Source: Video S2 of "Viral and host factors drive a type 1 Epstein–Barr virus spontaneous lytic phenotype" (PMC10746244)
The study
The authors characterise EBV-infected Burkitt lymphoma cell lines grown from patient tumour biopsies, and study when the virus is latent or in its lytic (productive) cycle and which viral and host factors are involved.

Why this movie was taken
BL720 cells, a human B-cell lymphoma line carrying EBV strain 720, were stained for gp350, a viral glycoprotein displayed on the surface of lytic cells, and sorted by flow cytometry into gp350-positive and gp350-negative populations. This movie shows the gp350-positive population; it is one of five such movies, with a sixth of gp350-negative cells. Cells settled into a silicone microcell array (described as 250 µm) in a glass-bottom dish. Each field was chosen to encompass a single well; parts of neighbouring wells are also visible. The images are greyscale, with no fluorescent marker shown. Images were taken every 30 min for 96 h (193 frames). No clock or scale bar is printed.

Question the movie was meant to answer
What happens to individual gp350-positive cells after sorting and return to culture, for example do they divide, die or do neither?

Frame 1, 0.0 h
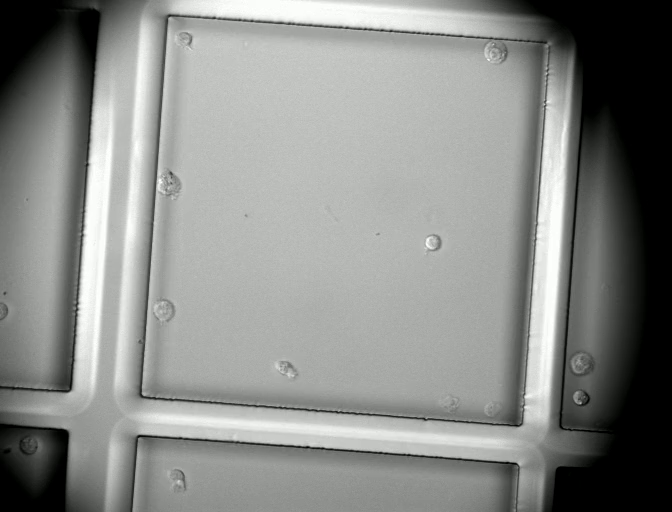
These are Burkitt lymphoma B cells, non-adherent and normally fast-dividing, that carry EBV as a nuclear episome. In most cells of such lines the virus is latent: it expresses few genes and is copied along with the host DNA. When it switches to the lytic cycle, immediate-early activators start viral gene expression, viral DNA is amplified, and late genes such as gp350 follow. Full lytic replication is classically expected to arrest the host cell and end in its death, but surface gp350 alone does not prove that a cell has released virus, or that it will die. Confining the sorted gp350-positive cells in wells lets individual fates be followed: division, death or persistence.

At the start, the central well holds about eight separate cells or cell remnants, already in varied condition. The cell near the upper right corner is large and round with a smooth outline, but a small dense core and scattered granules sit in paler cytoplasm, so it may be swollen and damaged rather than healthy. The cell in the right half is smaller, compact and refractile, with a small bleb or attached fragment. Others are granular, irregular or elongated, and two near the lower right corner are faint and ragged, probably dying or dead already. Lytic damage or sorting stress could explain this. No cell is clearly in division, and without a viability dye, survival must be judged from later movement and shape change.

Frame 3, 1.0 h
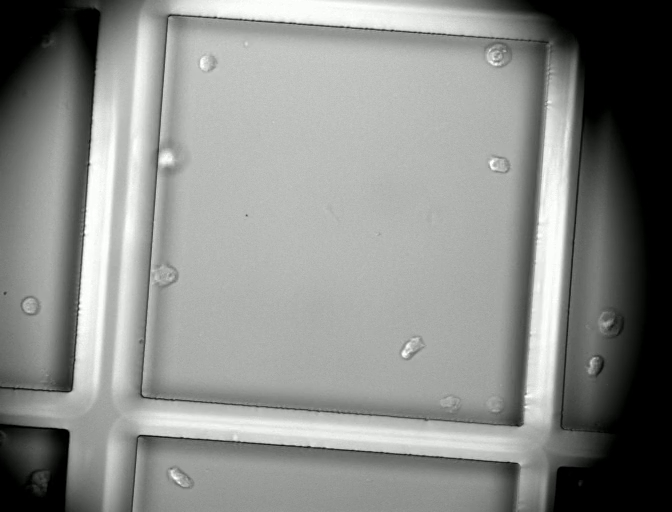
Several gp350-positive cells are alive and migrating, so displaying this late viral protein has not shut down their cytoskeleton. The compact cell in the right half stretches into a body with a narrow neck and knob, then shortens as it nears the right wall. The lower elongated cell first reaches the bottom wall, then crosses about a third of the well in the last half hour, roughly 2–3 µm/min if the well is 250 µm wide. Such shapes and speeds fit amoeboid lymphocyte crawling, probably driven by actin flow at the front and myosin contraction at the rear. Medium currents alone are unlikely, because cells travel in different directions while the two corner remnants stay put, supporting their reading as dead.

The fragment noted earlier on the compact cell was therefore probably a trailing uropod, not a damage bleb. The neck was not cytokinesis, since the well still holds about eight cells or remnants. The upper left-wall cell has left focus, perhaps lifting or climbing the wall.

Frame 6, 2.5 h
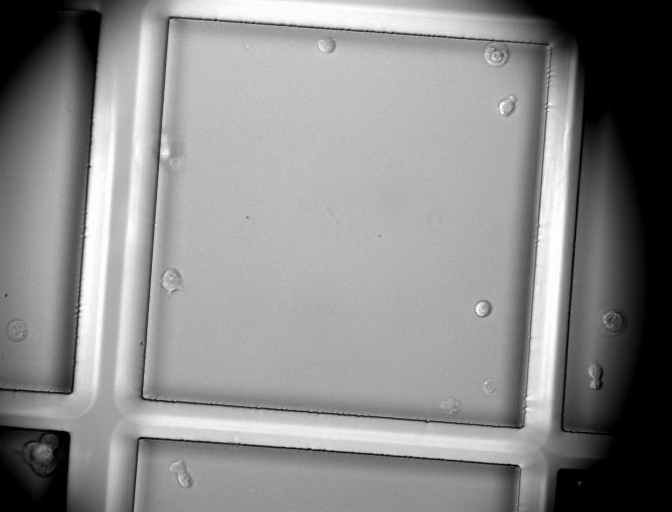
The gp350-positive cells are diverging in behaviour, but none has divided: the central well still holds eight cells or remnants. The fast crawler reaches the right wall by 1.5 h with a knob on its wall-facing side, a trailing uropod or a new front, then becomes round and compact. This may be a pause in polarised migration; early death or mitotic rounding cannot be excluded. The compact cell lingers, then moves toward the upper corner with a knob, while the small cell along the top wall covers about 50 µm in the last half hour, though it looks round in each frame. The granular left-wall cell travels up and back, so granularity does not mean it is dead.

In the left neighbouring well, one round cell becomes wider, paler and granular, probably swelling as its membrane fails; lytic replication or sorting damage could be responsible. Dumbbell shapes in the adjacent wells resemble uropods, and show no completed separation.

One corner remnant has shifted by roughly 10–15 µm, probably passively, so the earlier claim that both stay put no longer holds and its death is less certain.

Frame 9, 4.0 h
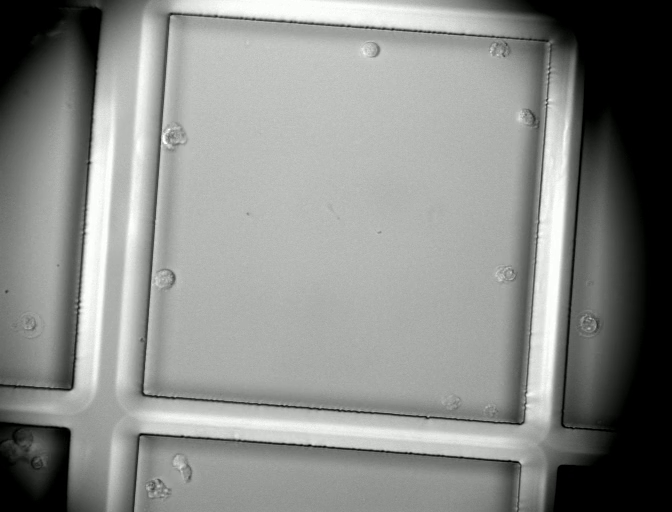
At least one gp350-positive cell, and probably two, die in this interval, while others keep crawling, and none visibly divides. The upper-corner cell loses its broad smooth outline by 3.0 h and collapses into a small granular remnant, probably after its membrane fails. The fast crawler stays round until 3.5 h, then by 4.0 h breaks into a clear vesicle beside a granular lobe. That favours dying over a mere pause; mitosis is less likely, since two intact daughters do not appear. In the left neighbouring well, the swollen cell now has a thin pale envelope around a shrunken granular core, supporting membrane failure. Lytic replication or sorting injury could explain these deaths.

The compact cell instead stretches into an arc with a trailing knob at 3.5 h, then shortens against the right wall, so its cytoskeleton still works. The granular left-wall cell withdraws its protrusions and rounds up. The upper left-wall cell returns to focus with ragged edges, its viability uncertain. The second granular body in the lower well moved in from outside the field, not from a division.

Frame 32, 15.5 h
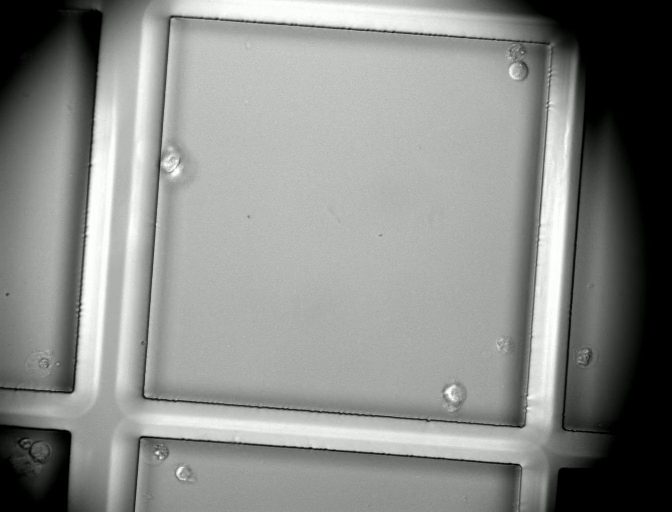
The gp350-positive population is now split between persistent crawlers and dead remnants, with no visible division in the central well. The granular left-wall cell and the compact right-wall cell both leave their walls by 6.0 h, so the granular cell's earlier rounding was temporary. The granular cell reaches the ragged left-wall cell between 7.5 and 8.0 h and settles beside it, making a group of two. The compact crawler passes through the middle of the well, is down near the bottom wall by 9.5 h and reaches the lower right corner by 11.5 h, where both corner remnants are attached to it by 12.0 h. It is adhering to and gathering dead material, which explains the fewer separate bodies; engulfment is not shown.

The top-wall cell reaches the corner remnant and, after brief protrusions at 12.5, 13.5 and 15.0 h, is smooth and round at 15.5 h, apparently intact. In the lower well, the granular cell that moved in shows a swollen pale envelope around its core from 4.5 h on, probably because its membrane has failed; lytic replication remains one possible cause. Remnants also shift by tens of micrometres, probably pushed, dragged or drifting, so displacement alone is not proof of life.

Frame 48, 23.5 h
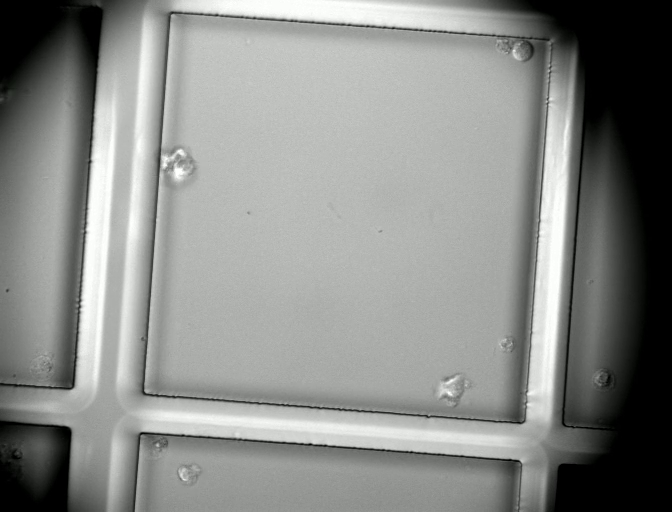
The surviving gp350-positive cells keep remodelling their shape but now barely travel, and none shows a clear division. The lower-right cell draws out a point by 17.0–18.0 h, becomes more oval by 21.0 h and is angular with several projections at 23.5 h, all beside the same debris. Its actin cortex is probably still active while adhesion to that debris holds it in place. This supports gathering or tethering over engulfment, since fragments remain outside the cell.

In the left-wall pair, one cell is a large smooth sphere for about an hour, 19.0–20.0 h, and the group then looks two-lobed at 21.0–22.0 h and compact at 23.5 h. The rounding could be entry into mitosis or only a contractile pause; the group is partly out of focus, and neither a chromosome plate nor a separating pair is resolved.

The upper-corner cell moves round to the far side of its remnant at 16.0 h, then stays smooth, round and in one place for the rest of the interval: probably intact, but no longer migrating, unlike its crawling neighbours. In the left neighbouring well, the dead cell's core fades into a granular ghost, consistent with continuing breakdown after membrane failure.

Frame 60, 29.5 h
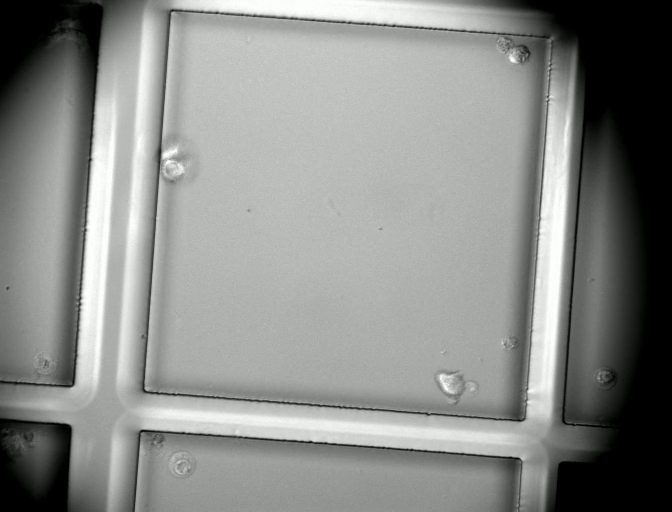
The gp350-positive cells keep diverging: two die, while others remodel or crawl, and no division is clearly caught. The upper-corner cell, smooth, round and still for about ten hours, erupts into a cluster of small blebs and projections at 27.0 h, then draws back into a smaller, angular, granular body by 28.0–28.5 h. This sudden blebbing fits the contraction of an apoptotic cortex and probably marks its death. In the lower well, the irregular cell becomes smooth and round by 27.5–28.5 h, then at 29.5 h shows a swollen pale envelope around a condensed core. Its membrane has probably failed; lytic replication is a possible cause, but virus release is not shown.

The lower-right cell rounds at 24.5–25.5 h, extends sharp projections at 26.5–27.5 h, rounds again and is pointed at 29.5 h. This reversibility argues against mitosis or terminal rounding and fits active cortical contraction in a cell tethered to debris. In the left neighbouring well, a lobed cluster moves about 75 µm toward the top between 26.5 and 27.5 h, probably pulled by live crawlers.

The left-wall group shows three separate round bodies at 24.0, 25.0 and 28.5 h, although only two cells met there and no other cell has joined. One has probably divided unseen, though fragmentation is possible.

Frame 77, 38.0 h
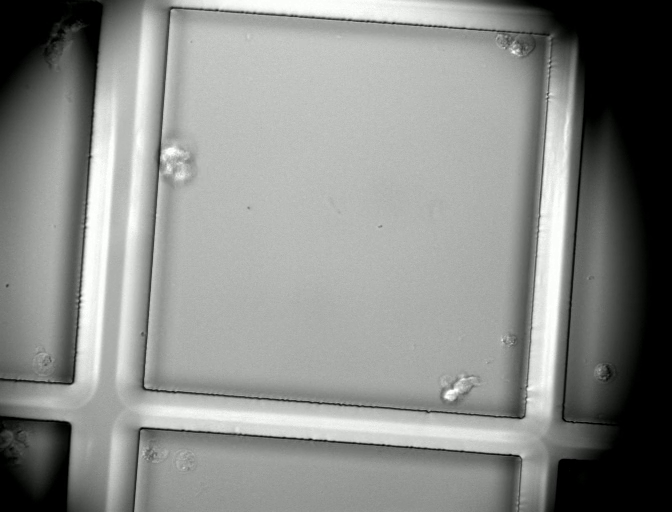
A gp350-positive cell divides, the first clear division in the central well. The lower-right survivor, still pointed at 30.5 h, is round at 31.0 h with a straight band across its middle, probably chromosomes aligned at metaphase. By 31.5 h two similar, smaller cells lie apart in its place, so anaphase and cleavage took at most about half an hour. They round up at 32.5 h, change shape at 34.0 h and become elongated with projections by 38.0 h, so they appear alive and have probably stayed attached to each other and to the debris. Surface gp350 therefore did not irreversibly arrest this cell. Late genes such as gp350 normally need viral DNA replication (PMC11195279), so a lytic cycle that stopped early would not explain it; failure after late-gene expression, gp350 acquired from bound virions or a sorting error remain possible.

The upper-corner cell develops a pale envelope around its granular core by about 32.0 h, so blebbing death is followed by swelling, probably as its membrane becomes leaky. The swollen lower-well cell becomes a granular ghost, supporting membrane rupture. The left-wall group keeps rearranging, with three bodies distinct at 31.5 h and about four at 33.0 h; overlap leaves any division there unproven.

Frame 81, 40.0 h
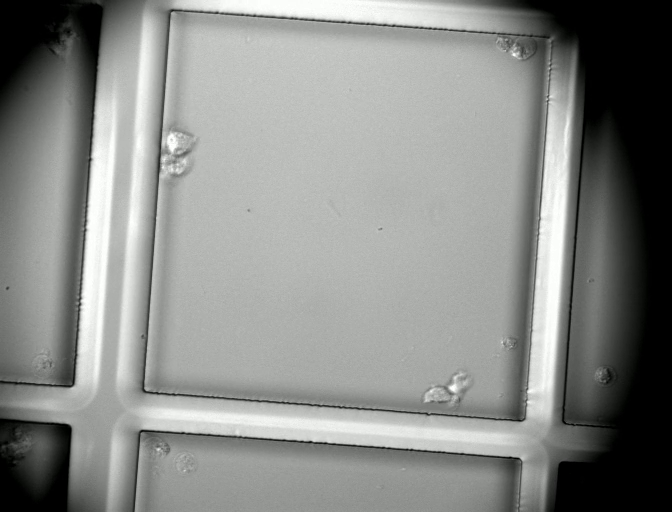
Both daughters of the gp350-positive division are still alive about 8.5 h after they separated, and they are now more polarised and active. One is rounded and refractile at 38.5 h. By 39.0 h each is stretched away from a narrow shared contact with its free end pointing outward, then both shorten at 39.5 h and splay again by 40.0 h with a small granular fragment at the junction. The pair pivots but gains only about 10 µm, as expected if each cell crawls outward while rear adhesion, probably through uropods or the sticky debris, holds them together. A persistent cytokinetic bridge is possible but cannot be resolved. Neither daughter shows a swollen envelope, so no lytic death has followed yet.

The left-wall group also keeps rearranging, lengthening at 39.5 h and showing two main bodies at 40.0 h; its lobe number fluctuates, so this is not evidence of division. The upper-corner cell stays swollen around its granular core, supporting its death.

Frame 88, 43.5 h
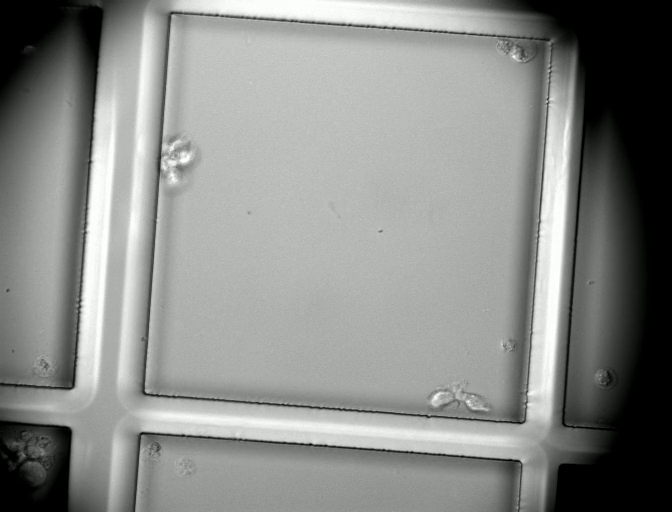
Both daughters of the gp350-positive division remain alive about 12 h after separating, cycling between polarised and contracted shapes without a second mitosis. They stretch apart around a granular junction at 41.0 h, put out several spikes at 42.0 h, round into a tight pair at 42.5 h, then spread into irregular lobes at 43.0 h and point outward again by 43.5 h. Such reversals within half an hour fit actin protrusion alternating with myosin contraction, and make the rounding unlikely to be mitotic. The pair gains little ground, so adhesion to each other or to debris probably still restrains it.

The left-wall group goes from a compact two-lobed form at 40.5 h to about four lobes at 41.0 and 42.5 h. It may hold more than two living cells, but overlap leaves any division unproven. The upper-corner cell keeps its pale envelope while its core distorts, and the lower-well ghosts show no recovery, as expected of dead cells.

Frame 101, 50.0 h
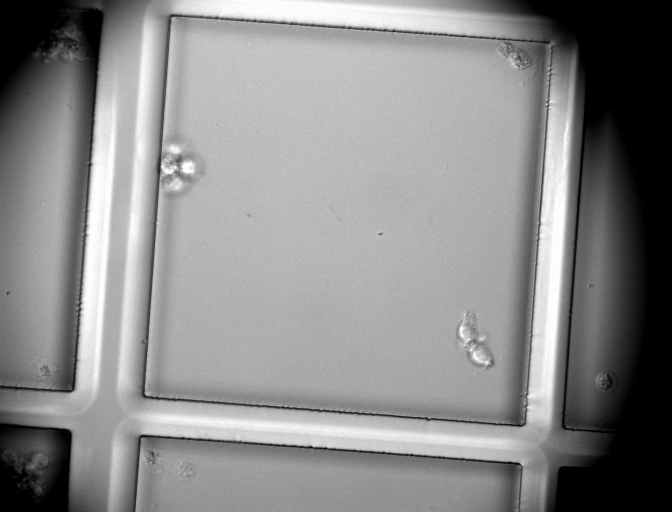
Both daughters of the gp350-positive division are still alive about 18.5 h after separating, and they now travel as a pair, so their mutual adhesion no longer keeps them in one place. They leave the bottom wall by 45.5 h, reach the right wall by 46.0–46.5 h, then turn back toward the corner and climb again by 50.0 h, covering roughly 15–30 µm between views. The reversals and outward-pointing ends suggest two crawlers pulling against each other, the stronger one setting direction. One daughter is round beside a spiky partner at 49.0 h, but both are elongated by 50.0 h, with no second mitosis.

The remnant near the right wall disappears as a separate body once the pair arrives, and a granular knob later rides on one daughter, so they probably collected it; engulfment is not shown.

The dead upper-corner cell loses its pale envelope within half an hour, between 48.0 and 48.5 h, leaving granular bodies, probably as its membrane collapses. The left-wall group keeps changing shape and shows rounded lobes at 50.0 h, with no division resolved.

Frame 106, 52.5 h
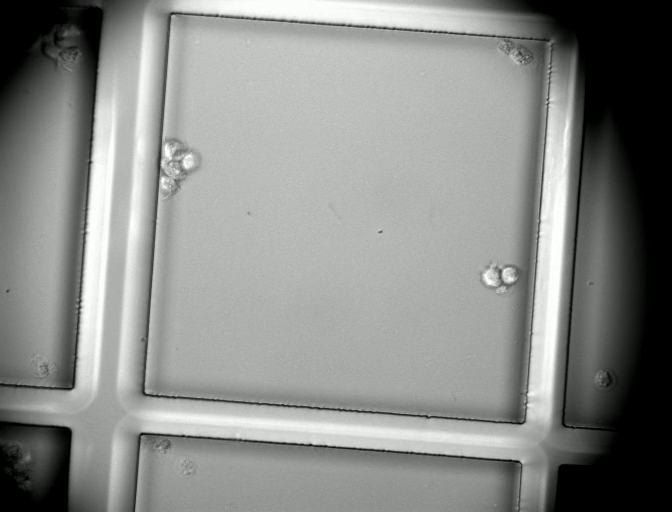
Both daughters of the gp350-positive division are still alive about 21 h after separating, and they have not visibly divided again. They keep repolarising while joined: they splay end to end at 50.5 h and shorten at 51.0 h. At 51.5 h one is round while its partner stretches toward the right wall, as if one has contracted while the other crawls. They then move about 30 µm up the well in the last half hour and end as two smooth, tightly apposed spheres with granular fragments at their edges. Because the fragments stay outside, carried debris remains likelier than engulfment. The joint rounding could be another contractile pause, as at 42.5 h, or entry into mitosis, which the time elapsed allows; no chromosome plate is visible.

The left-wall group now shows about four bodies more consistently, two smooth and refractile and two more granular at 52.5 h. It therefore probably contains more than two cells or remnants, though no division was caught. The upper-corner remnants and lower-well ghosts show no recovery.

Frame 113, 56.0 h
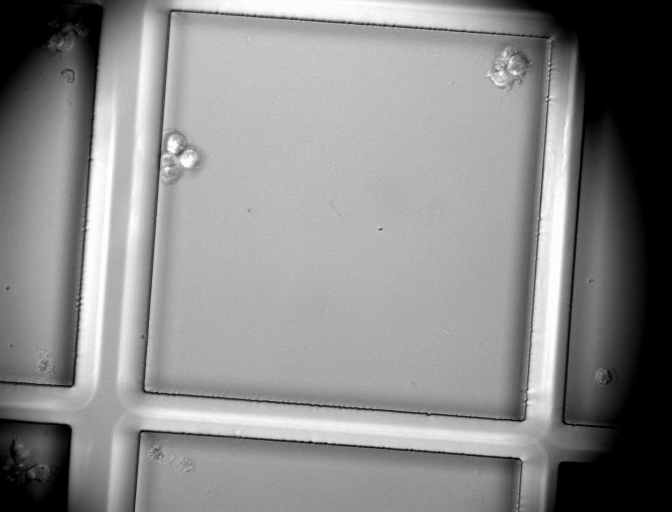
The daughters of the gp350-positive division are still alive and migrating about 24.5 h after separating. The joined pair climbs along the right wall and covers roughly 140 µm by 55.0 h, at about 1 µm/min, touching the dead cell's remnants in the upper corner by 54.5–55.0 h. The two cells keep changing their relative positions and look mostly round on the way, one with a pointed tip at 53.5 h. This sustained travel makes the mitotic entry considered at 52.5 h unlikely, and fits amoeboid crawling with brief contractions between views.

At the corner the pair gathers the remnants. At 55.5 h two large smooth cells are still distinct from the small granular bodies stuck to them, and by 56.0 h they form one ragged cluster of about three lobes, probably held by adhesion, as with the earlier debris. The extra lobe is therefore more likely a remnant than a new daughter; no second division is shown.

The left-wall group becomes spiky at 55.0 h and returns to rounded lobes by 56.0 h, so it still contains living cells, with no division resolved.

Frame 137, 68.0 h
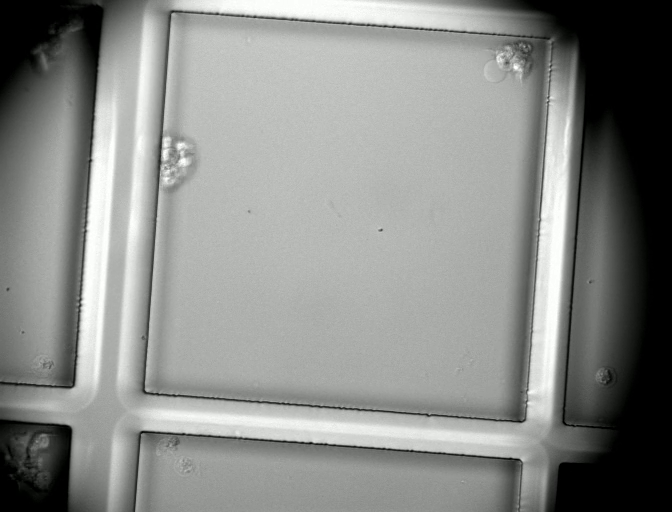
The two daughters of the gp350-positive division stay alive in the upper corner for most of this interval. Through 63.5 h they remain recognisable as two large smooth cells that send out points and turn about each other, carrying the granular remnants with them. At 63.5 h a pale rounded bulge appears at the edge of one daughter, and by 65.5 h a thin-walled, clear sphere about 14 µm across hangs from the cluster. Two bright, compact bodies lie beside it through 68.0 h and still push out thin projections, so the sphere has not simply replaced a cell. It is probably a large membrane bleb or shed vesicle, from a damaged daughter or from a dead remnant, and may be an early sign of failing membrane control.

The left-wall group goes from spiky at 60.0 h to two or three bright, rounded bodies at 62.0 h, then looks more lobed at 66.0–68.0 h. Unseen division between these views, blebbing or fragmentation could explain the smaller lobes; no metaphase or separation is shown.

In the right neighbouring well, a ragged cluster is visible only at 64.0 h, probably carried through by crawling cells. The lower-well ghosts show no recovery.

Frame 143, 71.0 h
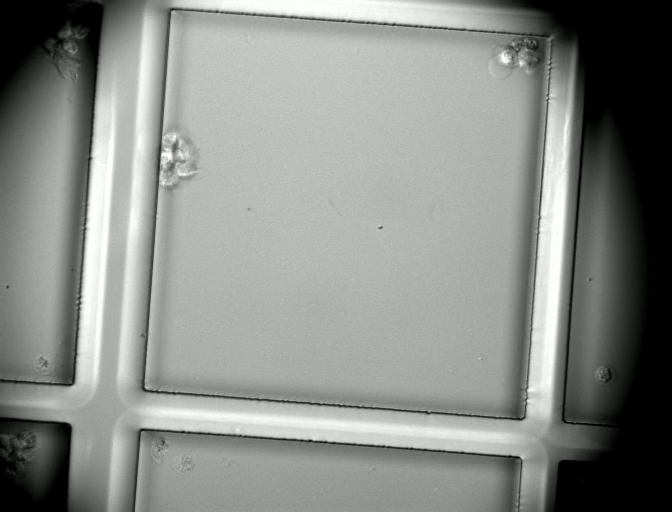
The upper-corner cluster still contains living cells, while the clear sphere beside it behaves as inert membrane. The sphere keeps its roughly 15 µm outline for three hours and only grows fainter. Motile blebs are normally pulled back within minutes by a rebuilt actin cortex, so this is more likely a detached vesicle or a cell whose membrane has failed. Next to it, two bright compact bodies shift and push out thin projections between views. They are probably the two daughters of the gp350-positive division, since no other live cell had reached this corner, though overlap with the remnants prevents certainty.

The left-wall group stays put but remodels between every view: separate bright lobes at 69.0 h, a smooth round body at its lower edge at 69.5 h, and a pointed projection by 71.0 h. This fits living cells held by adhesion; no division is resolved. In the left neighbouring well, a lobed cluster repeatedly stretches and shortens, so gp350-positive cells remain active there too. The lower-well ghosts show no recovery.

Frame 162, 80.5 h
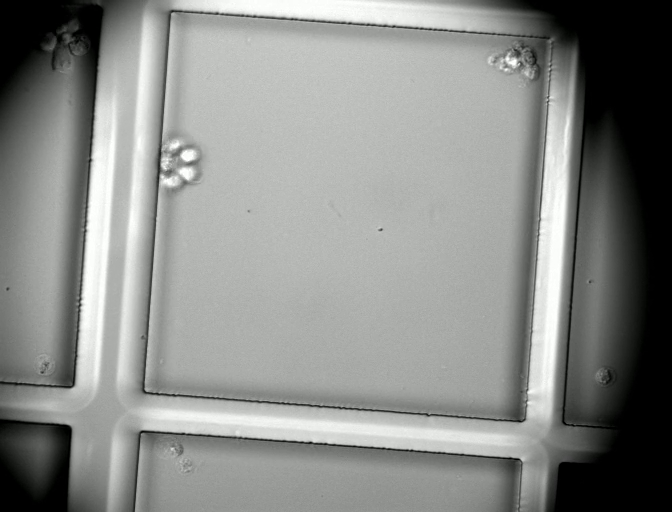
The left-wall group now looks like a small colony of gp350-positive cells. Its bodies spread and regroup against the wall through 77.5 h, about four bright lobes stand apart at 79.0 h, and by 80.5 h five or six rounded bodies form a rosette. Their smooth, refractile surfaces suggest intact cells. Only two cells first gathered there and none has joined since, and the group's footprint has grown by roughly half or more, so proliferation is now probable. Remnants, blebs and overlap could still add lobes, and no mitosis was resolved.

The upper-corner cluster swings away from the corner at 75.0–76.0 h and is back by 78.0 h, which suggests at least one living crawler is pulling it. Three rounded bodies stand out at 75.0 h where two were bright before, either an unseen division or a remnant turned into view. The clear sphere is carried round the cluster until about 77.0 h and has gone by 78.0 h, probably because its inert membrane collapsed or detached. By 79.5–80.5 h the bodies have become irregular and change little between views.

Clusters in neighbouring wells also keep reshaping or moving in and out of view. A lower-well ghost shifts about 10 µm, probably passively, and shows no clear recovery.

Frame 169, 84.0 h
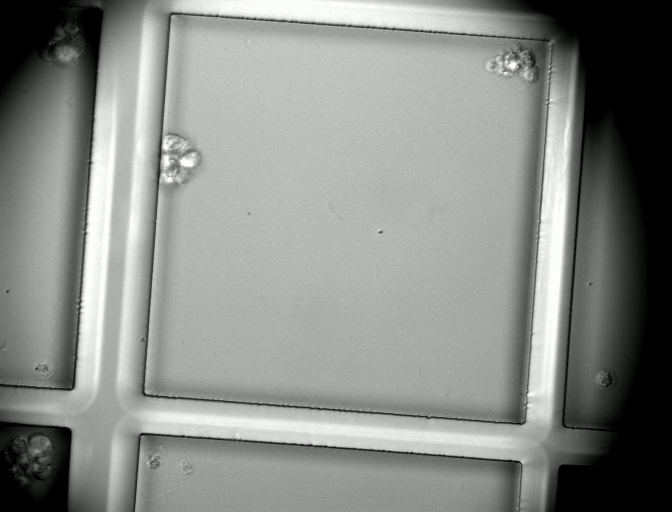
The gp350-positive cells in the left-wall group are still alive and active, while the upper-corner cluster has stopped remodelling. The left-wall rosette pushes out a round body at its lower edge by 81.0 h, becomes irregular and radiating at 81.5–82.0 h, and regains rounded, refractile lobes by 83.0–84.0 h. Cells probably alternate protrusion and contraction while adhesion keeps the colony at the wall. Lobe number rises and falls with these shape changes, so proliferation remains probable but uncounted, and no mitosis is shown.

The upper-corner cluster keeps the same granular, lobed arrangement in every view, as unchanging as the dead ghosts in the lower well, although it had reshaped between most views until about 79 h. The daughters of the earlier division, if they are among these bodies, have therefore probably died around 80 h, about two days after they separated. A bright lobe alone is no sign of life here.

In the diagonal lower-left well, a many-lobed cluster enters, leaves and returns within three hours, probably pulled by live crawlers. One lower-well ghost shifts about 15 µm with its granular core and pale envelope still evident, so passive drift is likelier than recovery.

